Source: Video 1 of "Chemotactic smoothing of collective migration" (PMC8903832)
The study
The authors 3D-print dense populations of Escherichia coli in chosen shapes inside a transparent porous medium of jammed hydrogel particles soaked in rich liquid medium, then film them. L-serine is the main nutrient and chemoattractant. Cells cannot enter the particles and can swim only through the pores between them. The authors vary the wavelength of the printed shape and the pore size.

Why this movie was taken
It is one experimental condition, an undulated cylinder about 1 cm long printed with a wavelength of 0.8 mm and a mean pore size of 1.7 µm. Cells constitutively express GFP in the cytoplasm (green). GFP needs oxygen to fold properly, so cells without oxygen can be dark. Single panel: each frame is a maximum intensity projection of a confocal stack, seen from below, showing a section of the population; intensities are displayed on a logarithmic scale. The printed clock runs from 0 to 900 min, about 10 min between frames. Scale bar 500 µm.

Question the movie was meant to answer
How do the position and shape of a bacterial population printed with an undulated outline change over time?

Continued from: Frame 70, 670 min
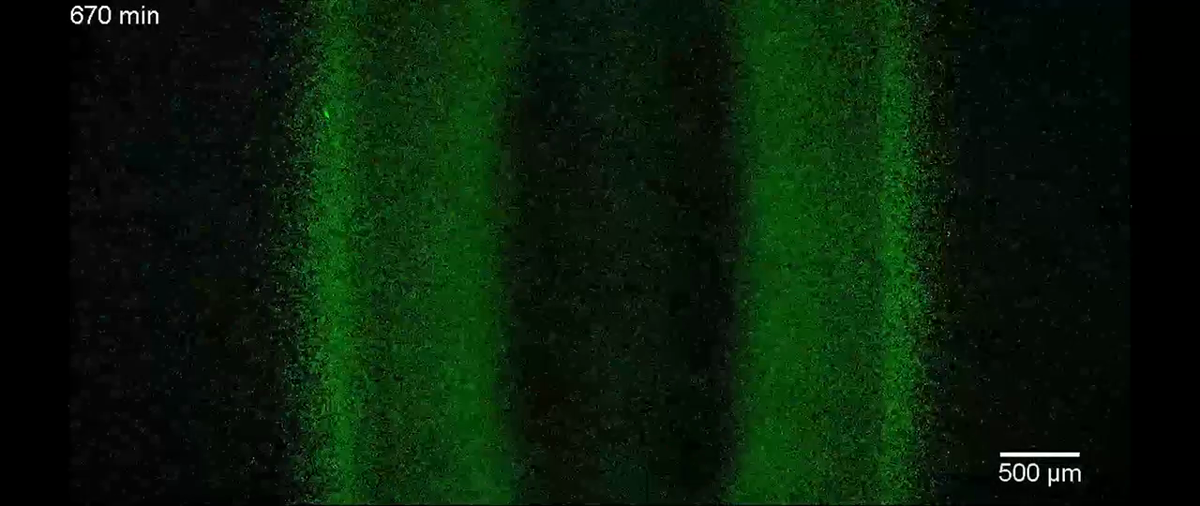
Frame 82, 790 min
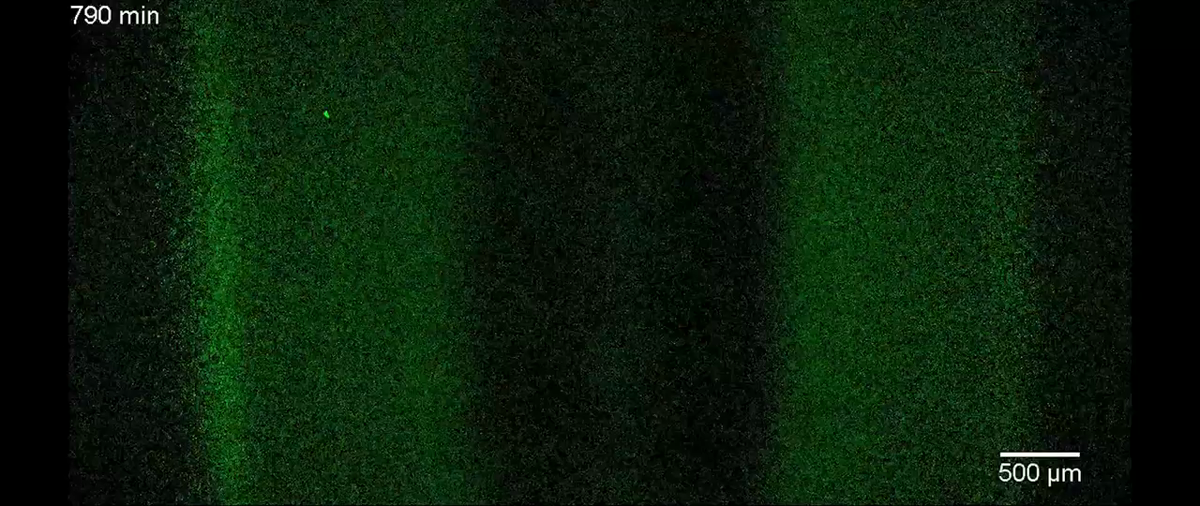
The population still expands as two nearly flat fronts, now slightly faster: each advances about 650–750 µm in 120 min, widening the population to roughly 5.3 mm without regrowing undulations. Leading cells are evidently still climbing serine gradients into fresh medium. The dark lane's borders follow at about a third of that pace, so the lane reaches about 2 mm and each fluorescent sheet keeps thickening. The borders lie where the front's edge passed between five and five and a half hours ago, when it too was slow, so the widening gap still fits a delayed loss of GFP rather than a failing front.

The sheets dim and even out, and from about 750 min one leading band fades almost into the cells behind it while the other stays distinct. Because both edges keep moving, the fading side has not stalled. Its cells may be sparser or carry less mature GFP, perhaps because oxygen or serine supply differs between sides; a front partly leaving the imaged depth would look similar.

Speckle now also rises in gel ahead of the fronts until it matches the lane's flanks, so lane speckle no longer separates dim cells from background. The old midline stays slightly brighter than both, which is modest evidence that cells or their remnants persist there.

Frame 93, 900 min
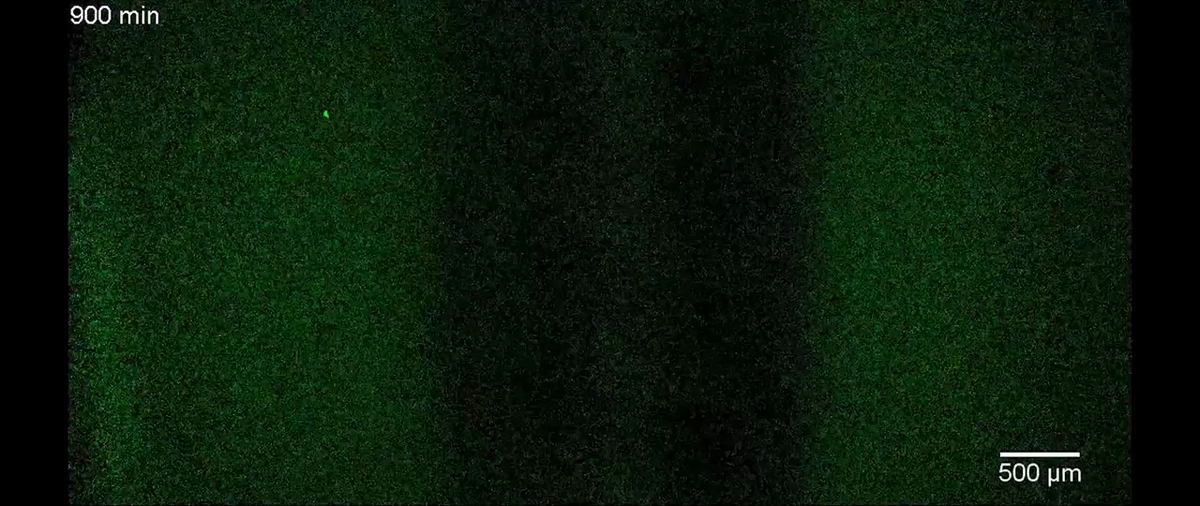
The population ends the movie as two smooth fronts leaving the imaged section, with no printed undulation regrown on the edge that stays readable. That front advances about 700–800 µm in 110 min, at or slightly above its earlier pace, so its cells are probably still eating serine and climbing the gradient they make. It has become more tilted, by roughly 250 µm across the section. This is a gradual lead at one end, much longer than the 0.8 mm print, so probably uneven supply or geometry rather than a returning bend.

The opposite population shows no distinct leading band. Its faint signal spreads to the field margin, so it probably kept expanding, but its edge can no longer be timed.

The dark lane's borders follow at less than a third of the front's pace, widening it to nearly 2.4 mm. They now lie where the front's edge passed a little over six hours ago, so cells laid down later stay bright somewhat longer; perhaps sparser cells exhaust their oxygen and nutrients more slowly. The old midline stays slightly brighter than the lane around it, modestly strengthening the case that dim cells or their remnants persist there.

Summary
*E. coli* that consume serine create the gradient they climb, so a dense population trapped in pores can drive its own expansion. The printed band first loosened and thickened while keeping its bends (0–90 min). From about 160 min cells clearly filled recesses faster than others extended bulges, and by 200 min both flanks advanced collectively. From about 220 min a leading band roughly 200 µm deep separated from the cells behind on each side, as expected when followers are left in depleted medium. The fronts were only faintly rippled at 420 min and nearly flat by 560 min. The core's GFP left the display ceiling at about 310 min and fell steadily; from about 440 min the midline became darkest, opening a lane roughly 1 mm wide by 560 min and nearly 2.4 mm by 900 min. Oxygen and nutrient exhaustion probably explain it, but GFP cannot distinguish dark cells from lost ones. The fronts kept travelling until they neared or left the imaged section.

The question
The population spread outward from both flanks and smoothed itself. The outline kept its 0.8 mm bends at 0 min, showed broad bulges and tight notches at 200 min, shallow in-register ripples at 420 min and almost straight fronts at 560 min. Recesses advanced about 1.2–1.3 times as far as bulges between 90 and 470 min, with the largest lead around 200 min, and no undulation regrew. The movie answers how position and shape change clearly up to about 560 min, but only partly at 900 min, when one edge is unreadable. It does not show why: faster chemotaxis in recesses, receptor saturation at bulges and geometric convergence remain unseparated, because serine and single cells were not measured. In the same study's simulation with little nutrient, no front forms and the bends persist, which fits a nutrient-driven front but does not choose between these.

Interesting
1. The fronts surge to almost 3 µm/min near 200 min, slow to about 2 µm/min between 300 and 400 min, then speed up to 6–7 µm/min late, starting as the outline flattens. Leading cells may meet steeper gradients, switch attractant, become faster swimmers or still be approaching a steady travelling speed; a model of this medium gives about 2.5 µm/min over a similar time (PMC9119553). I am fairly sure of the acceleration, not the cause. Track single cells, measure serine and re-print cells taken from the front.

2. The dark lane's border stays about five hours behind the front's edge from 510 to about 800 min, then falls to about six. The lane looks slow mainly because it retraces the front's own earlier, slower advance. This could mark a delayed physiological collapse. The pattern is clear; the mechanism is uncertain. Combine oxygen and pH sensors, viability dyes and an oxygen-independent fluorescent protein, then restore oxygen.

3. Dim patches behind former recesses stay in place while the outline flattens, yet the dark lane later swells toward the former bulges, where cells arrived first, so the pattern reverses. Past shape may leave a record first in cell density and later in time since colonisation. I am moderately sure. Count cells by DNA stain or plating, and vary wavelength.

